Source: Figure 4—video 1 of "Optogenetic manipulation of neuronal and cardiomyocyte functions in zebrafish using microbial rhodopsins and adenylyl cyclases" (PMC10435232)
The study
The authors express light-sensitive microbial proteins in chosen cells of living zebrafish larvae, illuminate those cells, and record behaviour or heartbeat.

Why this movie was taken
It is the heart test of GtCCR4, a light-gated cation channel from the alga Guillardia theta, fused to EYFP with membrane-trafficking and ER-export signals ("3.0") and expressed in cardiomyocytes: Tg(myl7:GAL4FF);Tg(UAS-hsp70l:GtCCR4-3.0-EYFP, myl7:mCherry). The 4-day-old larva, from a line lacking melanophores, was briefly anaesthetised, embedded in agarose and left 20 min to recover. One greyscale panel, filmed with an infrared camera (67 fps at capture); brightness is not a fluorescent reporter signal. An area of 0.17 × 0.25 mm including the whole heart received 520 nm light for 100 ms at 0.5 mW/mm². A green circle marks the stimulus. The printed clock runs from −2 s to 5 s; stimulation is presumably at 0 (not stated for this movie). No scale bar.

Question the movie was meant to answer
Does a brief light pulse to the heart change the heartbeat of a larva expressing this channel, and if so how and for how long?

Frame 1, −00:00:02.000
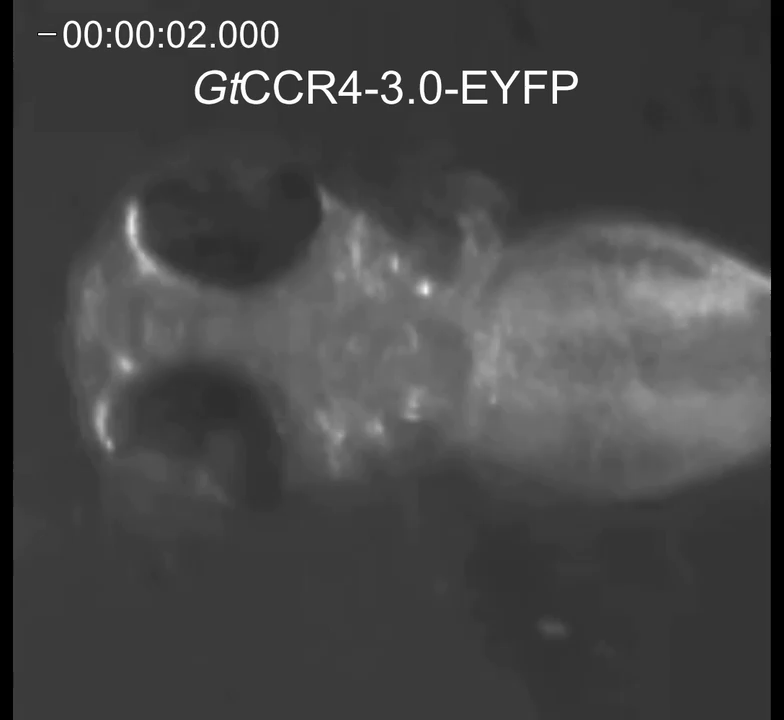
The system is the heart of a 4-day-old zebrafish larva, in which one atrium and one ventricle contract in sequence. Pacemaker cells at the venous inflow normally depolarise spontaneously. The action potential crosses the atrium through gap junctions, slows at the atrioventricular canal, then excites the ventricle, and calcium entry with each action potential drives contraction. Larvae of this age typically beat about two to three times per second.

In this fish the cardiomyocytes carry GtCCR4, which should pass cations, mainly sodium, inward under 520 nm light and depolarise them. The pulse thus asks whether a brief imposed depolarisation triggers an extra beat, or instead holds the cells depolarised so that their sodium and calcium channels stay inactivated and the heart pauses.

At −2 s the larva is unstimulated: no stimulus mark is present, so the channels should be closed. Infrared contrast shows the head with its two dark eyes, whose retinal pigment evidently persists without skin melanophores, and the broad yolk-bearing trunk behind. The heart should lie between them, under the back of the head, but its chambers cannot be clearly outlined here. A single frame cannot show rhythm; the heart is presumably beating spontaneously, which the next frames must establish.

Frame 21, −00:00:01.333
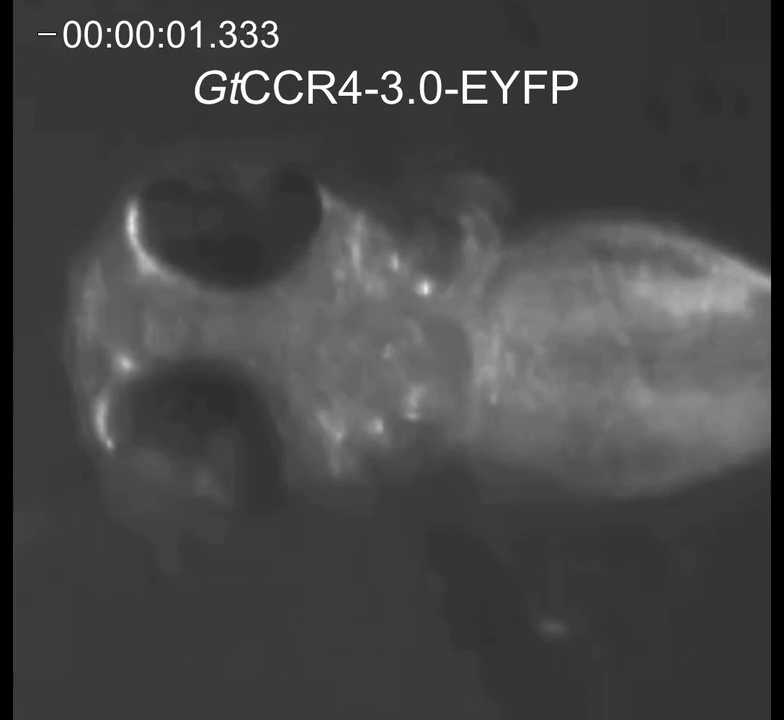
The unstimulated heart is beating, so its own pacemaker is driving the rhythm before any channel is opened. On the midline between the eyes and the front of the yolk, small bright specks and a curved edge repeatedly shift, fade and reappear, while the eyes, head and yolk stay still. This local motion fits heart walls contracting and refilling, or tissue tugged by them, rather than swimming or drift of the embedded larva. A similar arrangement returns after roughly a third of a second, suggesting about three beats per second, a normal rate at this age, though less than a second of coarsely sampled motion gives only an estimate.

Atrium and ventricle still cannot be told apart, so the order of contraction is not resolved. No stimulus mark has appeared; GtCCR4 should therefore remain closed, making this ongoing movement the baseline for judging any added beat or pause.

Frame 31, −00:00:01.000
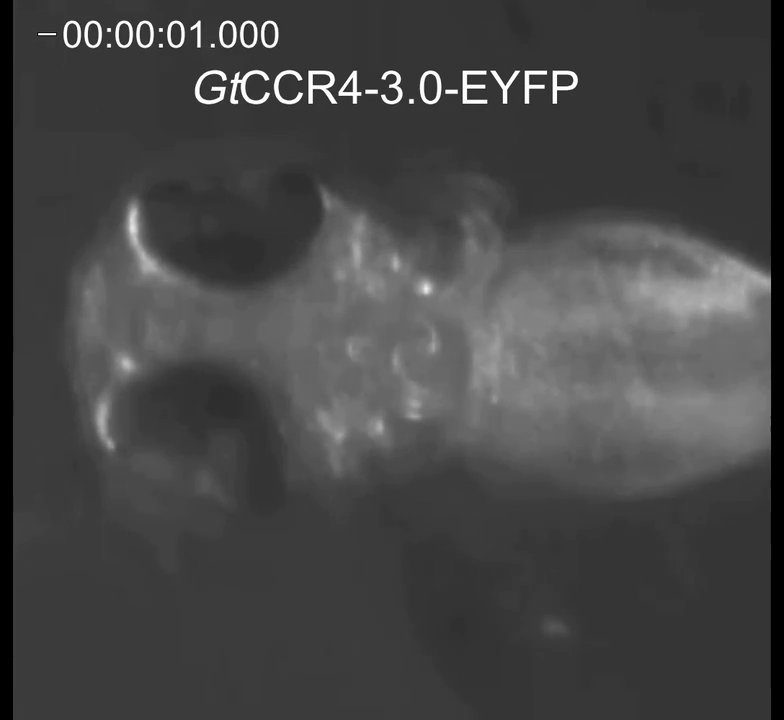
The heart completes one more spontaneous cycle. Curved edges on the midline, just ahead of the yolk, come into view early in the interval; the rearmost moves headward, fades by about −1.1 s and swings back toward the yolk by −1.0 s. These swings start about 0.30 s apart, so the heart beats between three and four times per second. The eyes and the bright spots flanking the heart region hold still, which supports wall movement from contraction and refilling over body movement.

The tissue at the front of the yolk is also drawn very slightly headward as the new cycle starts, at about −1.03 s. That is where blood enters the heart, so an inflow chamber shortening at the start of the beat would explain it, although the shift is small.

The edges probably brighten when a wall is angled to scatter infrared light toward the camera, so their brightness does not measure contraction strength. Paired arcs now hint at a rounded chamber, but which chamber it is cannot be assigned. With no stimulus mark, this rhythm remains pacemaker-driven baseline.

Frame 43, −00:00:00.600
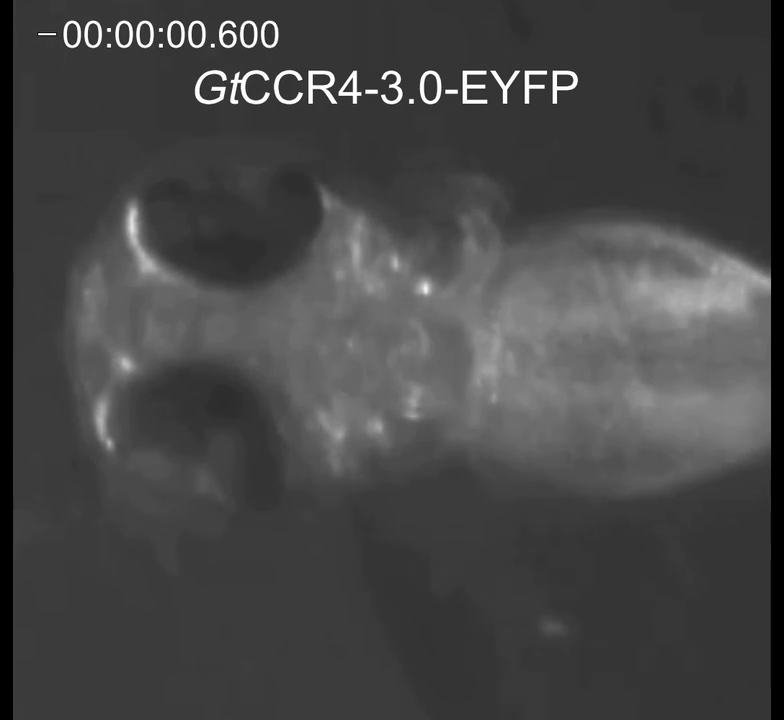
The heart completes a little over one more pacemaker-driven cycle, and its rhythm holds. The paired curved edges on the midline just ahead of the yolk run together into one sinuous line at about −0.93 s and weaken to a short trace by −0.8 s. They re-emerge as two spots at about −0.73 s, form clear arcs again by −0.67 s, and are weakening once more at −0.6 s. Matching phases return after about 0.27–0.3 s, which supports the earlier estimate of three to four beats per second.

This regularity fits inflow pacemaker cells that repolarise and drift back to threshold on a steady schedule, with each impulse spreading through the coupled muscle. The linked curve could be the walls of two chambers meeting, but that is a guess, and systole still cannot be assigned.

No stimulus mark is present, so GtCCR4 should be closed. At this rate about two more spontaneous beats should precede a pulse at 0.

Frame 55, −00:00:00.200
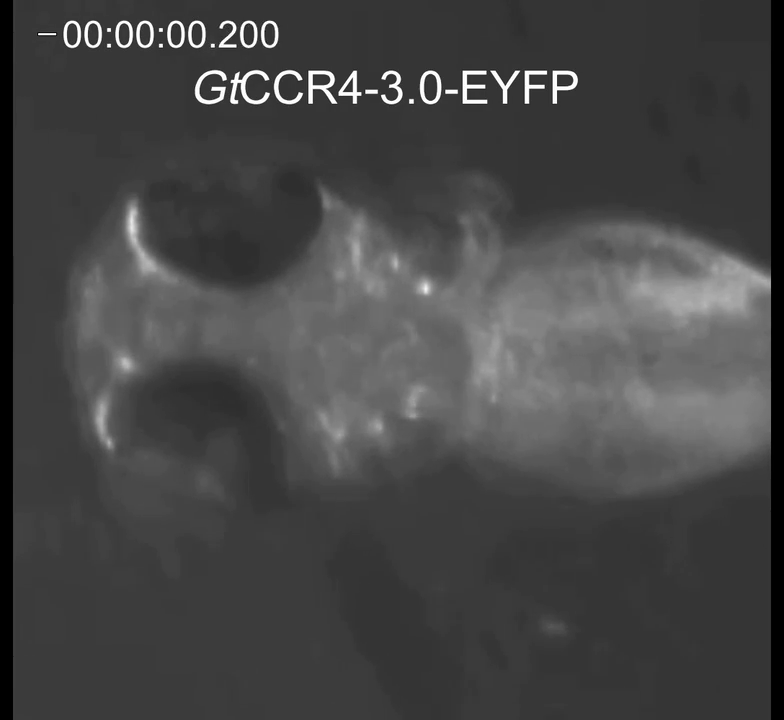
The heart goes through nearly one and a half more pacemaker-driven cycles, with no sign of slowing or a skipped beat. On the midline ahead of the yolk, the weak traces at about −0.53 s become two small spots at −0.47 s and clear paired arcs at −0.4 s. They then fade through −0.27 s, and a faint curved line is present at −0.2 s. The wall swing begins about 0.29 s after the previous one. Swings since −1.9 s have come every 0.29 s with hardly any variation, a rate near 3.4 beats per second.

No stimulus mark is present, so the channels should still be closed. At this rate a 100 ms pulse would span about a third of a cycle. Its first effect could therefore depend on whether it meets excitable muscle or muscle still refractory from its own action potential.

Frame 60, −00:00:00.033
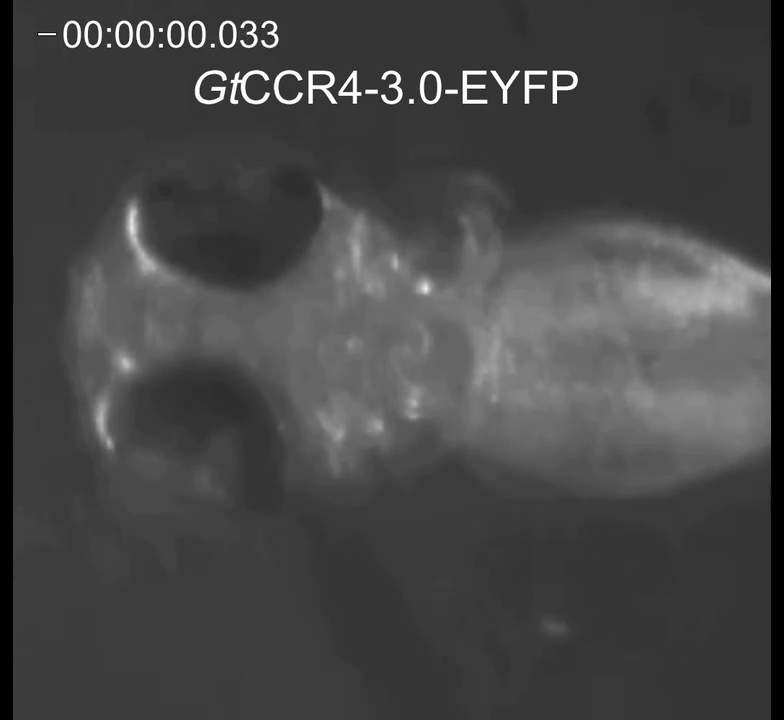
The heart enters one more pacemaker-driven cycle on schedule, its last before the presumed pulse. On the midline ahead of the yolk, the faint trace at −0.2 s gains a small spot at about −0.17 s and by −0.13 s has become clear arcs, with a separate spot closer to the head. This swing starts about 0.29 s after the last, so the rate stays near 3.4 beats per second.

The rear arc swings toward the yolk within two or three frames while the tissue at the front of the yolk is drawn slightly headward. The dark zone between them therefore shortens from both ends. The arc then begins a slower retreat headward, still visible at −0.03 s. A blood-filled inflow chamber, probably the atrium, emptying quickly into the chamber ahead, which then empties more slowly as the first refills, would fit this order, but the chambers are not labelled here.

No stimulus mark is present, so GtCCR4 should remain closed. Left undisturbed, the next beat should start near +0.14 s. A pulse at 0 would arrive about halfway between two beats, although the muscle's excitability then is unknown.

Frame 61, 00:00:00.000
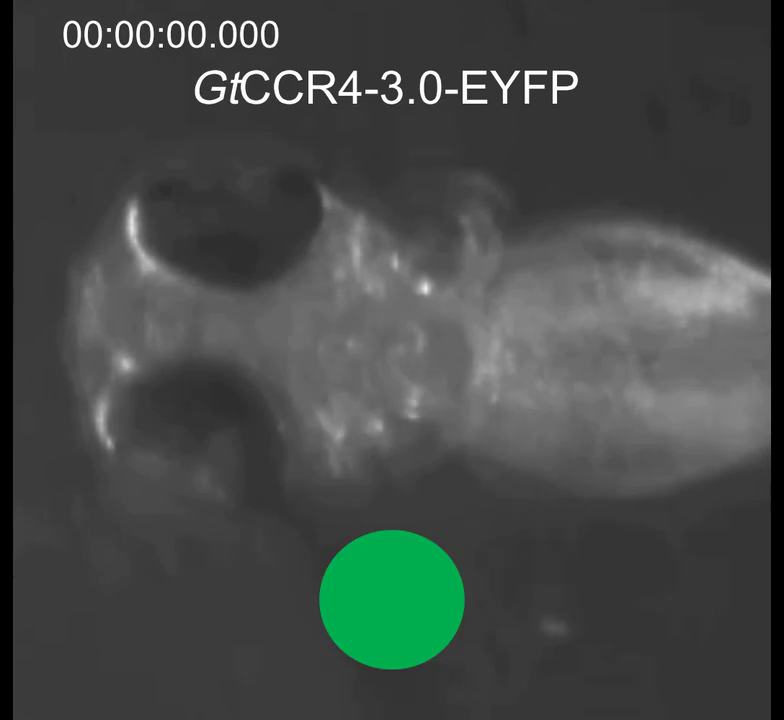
The 520 nm pulse begins about now: the stimulus mark has just appeared, which confirms 0 as stimulus onset to within one frame. The mark is drawn beside the larva, so it reports timing and does not show where the light falls; the lit area is the heart itself.

Within milliseconds, GtCCR4 in the cardiomyocytes should absorb the light through its retinal and open, letting sodium in and depolarising atrium and ventricle almost together instead of in their usual sequence. That current is not visible here, and contraction would lag it by the time needed for calcium entry and force development.

The heart shows no distinct response yet. The midline arcs and the spot nearer the head soften further and the rear arc keeps retreating headward, continuing the movement already under way, so this probably still belongs to the last spontaneous beat. The test is whether the next beat starts near +0.14 s, comes early, or fails to appear.

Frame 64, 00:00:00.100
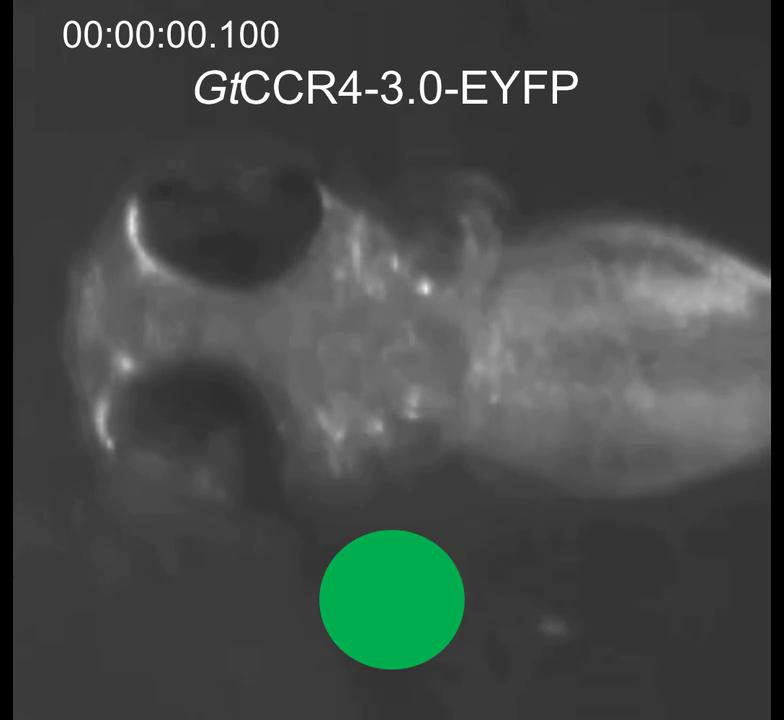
The heart makes a sudden movement during the pulse, one that its spontaneous beats did not produce. By 0.033 s, the first frame after onset, the tissue at the front of the yolk jerks headward beside the heart. It holds there at 0.067 s and is partly back by 0.1 s, so the dark zone ahead of it narrows abruptly. The same tissue was drawn slightly headward at the start of most earlier beats, but this pull is about four times as large and comes about 0.1 s before the next beat was due. The eyes, the bright spots flanking the heart and the rest of the yolk stay still.

This is probably a light-triggered contraction at the inflow end of the heart, in the atrium or the sinus region next to it. GtCCR4 lets sodium in across all the lit muscle at once, so many cells could fire and shorten together, which may make the pull stronger than an ordinary beat. A chance early beat is less likely, given such a steady rhythm.

The midline arcs meanwhile keep retreating and fading on their usual course and make no fast swing toward the yolk. The chamber ahead may still have been contracting or refractory from its last beat, or may have been activated at the same time and so could not fill normally.

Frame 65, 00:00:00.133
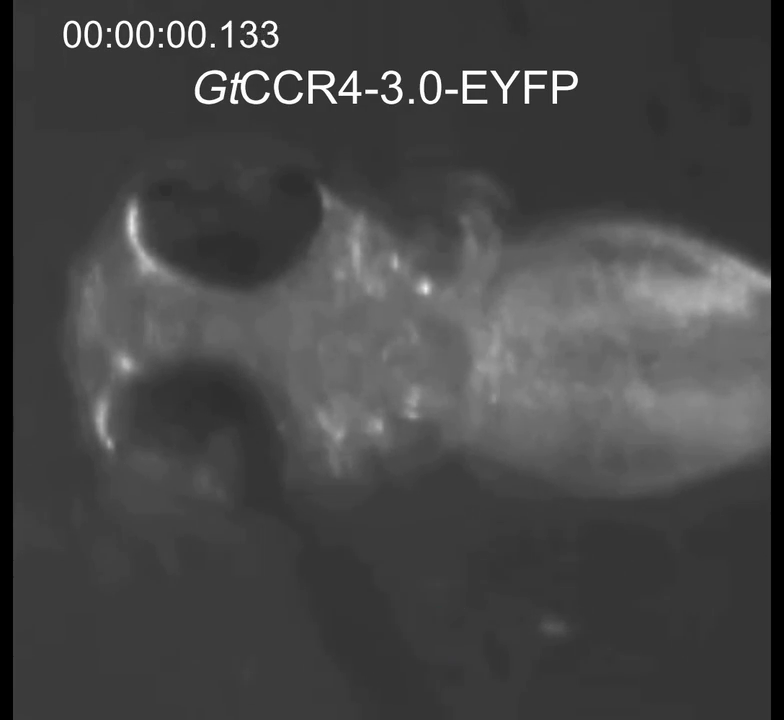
The pulse has ended and the inflow end of the heart has relaxed: the stimulus mark is gone at 0.133 s, consistent with 100 ms of light, and the tissue at the front of the yolk has almost returned to its resting position. In cultured cells the GtCCR4 current decays with a time constant near 40 ms (PMC10172181), so the sodium leak should now be shutting down over tens of milliseconds, and the membrane can then repolarise.

The heart shows a faint curved edge with a small spot beside it on the midline ahead of the yolk, slightly more distinct than the traces at 0.1 s. The next spontaneous beat is due about now, near 0.14 s, but its fast arc swing has not begun. If the pull during the pulse was a premature contraction, muscle and pacemaker cells may still be refractory from it. Continued depolarisation, holding sodium and calcium channels inactivated, would suppress the beat equally well. The next few frames should show whether this beat is merely late or lost.

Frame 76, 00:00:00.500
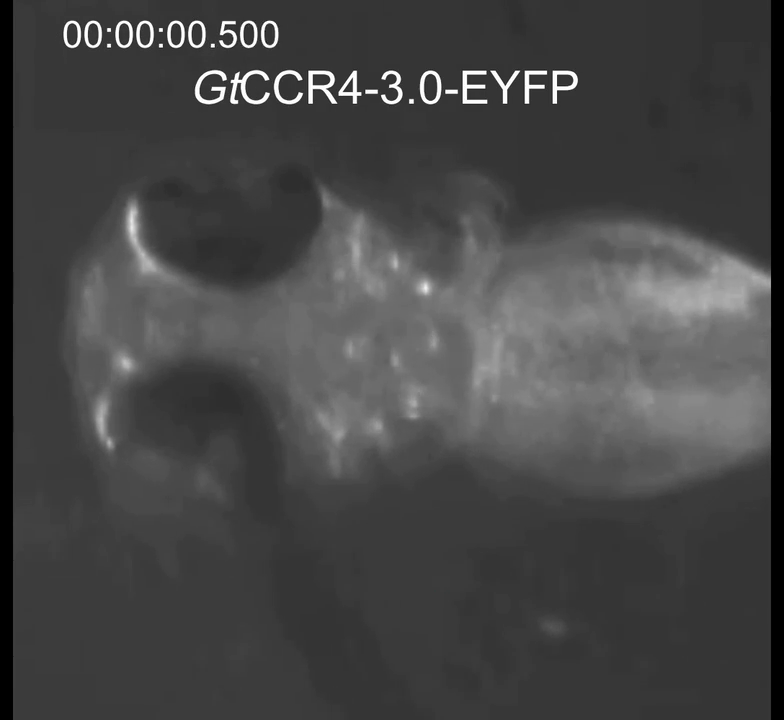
The heart pauses after the pulse and then begins a new beat at about 0.47–0.5 s. The beat due near 0.14 s never came: the faint midline edges only drift, resolving into two small spots that are distinct by 0.37 s and persist at 0.43 s, while the rear edge creeps slightly toward the yolk. At 0.5 s the rear arc has swung quickly toward the yolk and the spot nearer the head has reappeared, as at the start of each earlier beat. One beat is therefore missing. The following one, due near 0.43 s on the old rhythm, came only about 0.04 s late.

Relaxed chambers slowly filling with returning blood could produce the drift.

The quiet period outlasts the light by more than 0.3 s, much longer than GtCCR4 should need to close. If the pull during the pulse was a premature contraction, this resembles the pause after any extra beat: the muscle is refractory when the next impulse is due, or the pacemaker has been discharged and must drift back to threshold. Lingering depolarisation that inactivates sodium and calcium channels is the alternative. Movement alone cannot separate these.

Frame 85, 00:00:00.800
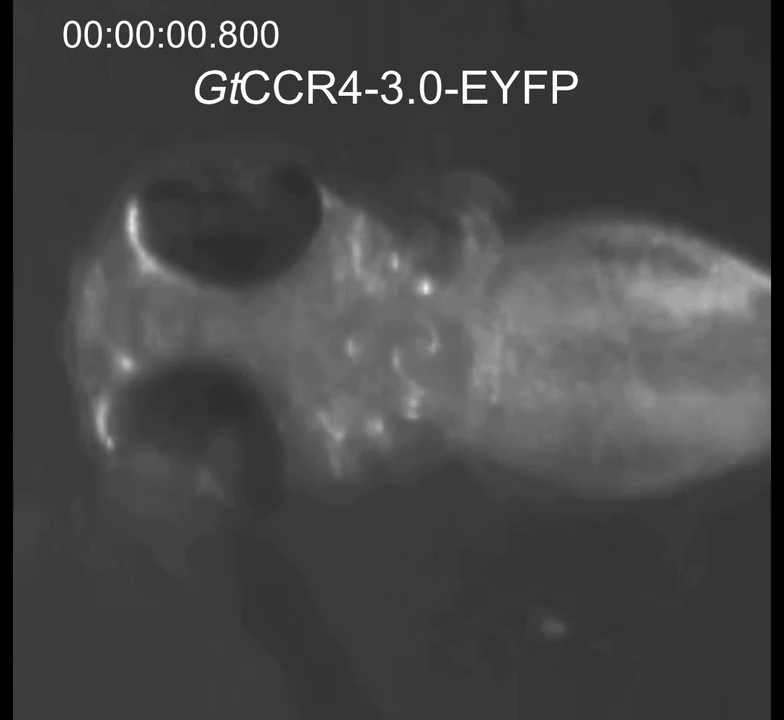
The heart has resumed beating, so the pause was brief and reversible. The beat that began just before 0.5 s runs its course: paired midline arcs stand clear at 0.5–0.53 s, fade to faint traces by about 0.67–0.73 s, and are clear again with the headward spot at 0.8 s. The next beat thus starts about 0.29 s after the first, already the baseline period.

The last beat before the pulse and the first after it begin 0.63 s apart, about 2.1 normal cycles, so one arc swing is missing. The new beats fall only about 0.04 s behind the old schedule. Pacemaker cells that kept firing while one impulse failed to excite refractory muscle would give nearly this timing. So would a pacemaker reset by the contraction during the pulse that then took about one and a half cycles to fire again. The timing therefore does not show whether the pacemaker itself was silenced.

Either way, GtCCR4 has probably closed, the membrane has repolarised, and the heart's sodium and calcium channels have recovered enough to carry a full beat.

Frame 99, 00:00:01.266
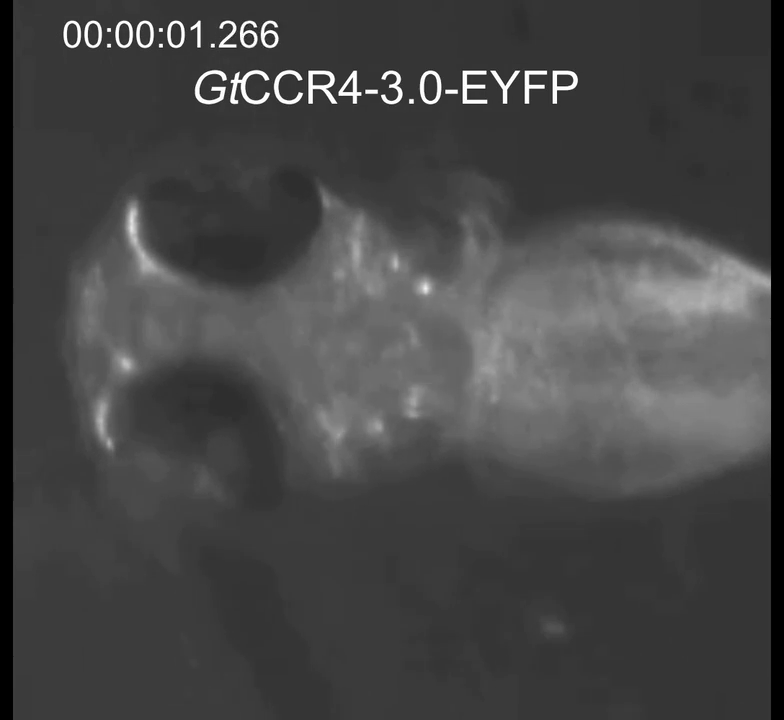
The heart keeps beating regularly after its pause, completing roughly one and a half more cycles, so recovery is sustained rather than a single escape beat. On the midline ahead of the yolk, the paired arcs at 0.8 s join into one sinuous line by 0.87 s, as they did before the pulse. They fade to traces by 1.03 s, return with the headward spot at 1.1 s, and are weak again by 1.27 s. Successive beats start about 0.30 s apart, close to the 0.29 s baseline, with no obvious rebound acceleration.

The familiar sequence of wall movement, again starting with a slight headward pull at the front of the yolk, suggests that excitation is spreading in its usual order from the inflow. The beat near 1.06 s is still about 0.04 s later than the old rhythm would have placed it, so the small delay left by the pulse has been neither corrected nor enlarged. Most GtCCR4 has probably closed; any remaining current is too small to disturb pacing visibly.

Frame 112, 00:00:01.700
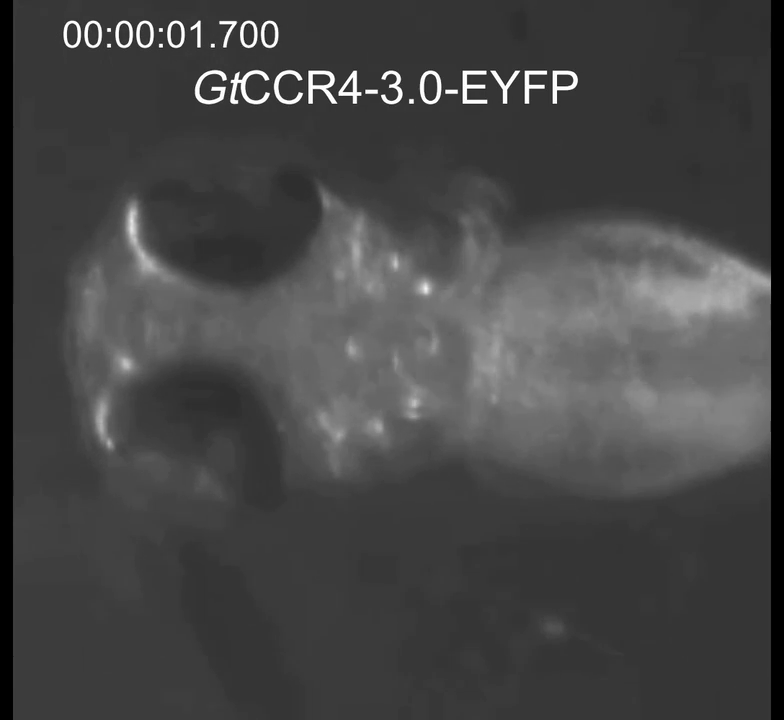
The heart keeps its own rhythm through nearly one and a half more cycles, with no further pause, so pacemaking and conduction remain stable more than a second after the light. On the midline ahead of the yolk, the arcs and headward spot return at 1.4 s, join into the sinuous line at 1.47 s, fade by 1.57 s, re-emerge as small spots at 1.63 s, and are clear again at 1.7 s. This order matches the cycles before the pulse, so the walls are moving in their usual sequence.

Clear phases at 0.8, 1.1, 1.4 and 1.7 s give a period near 0.30 s, or about 3.3 beats per second, against 0.29 s before the pulse. That difference is a few milliseconds, far less than one frame. Neither a residual GtCCR4 current nor the sodium load it may have left is changing the pacemaker's rate by an amount that matters here. The heart has essentially returned to its starting rate.

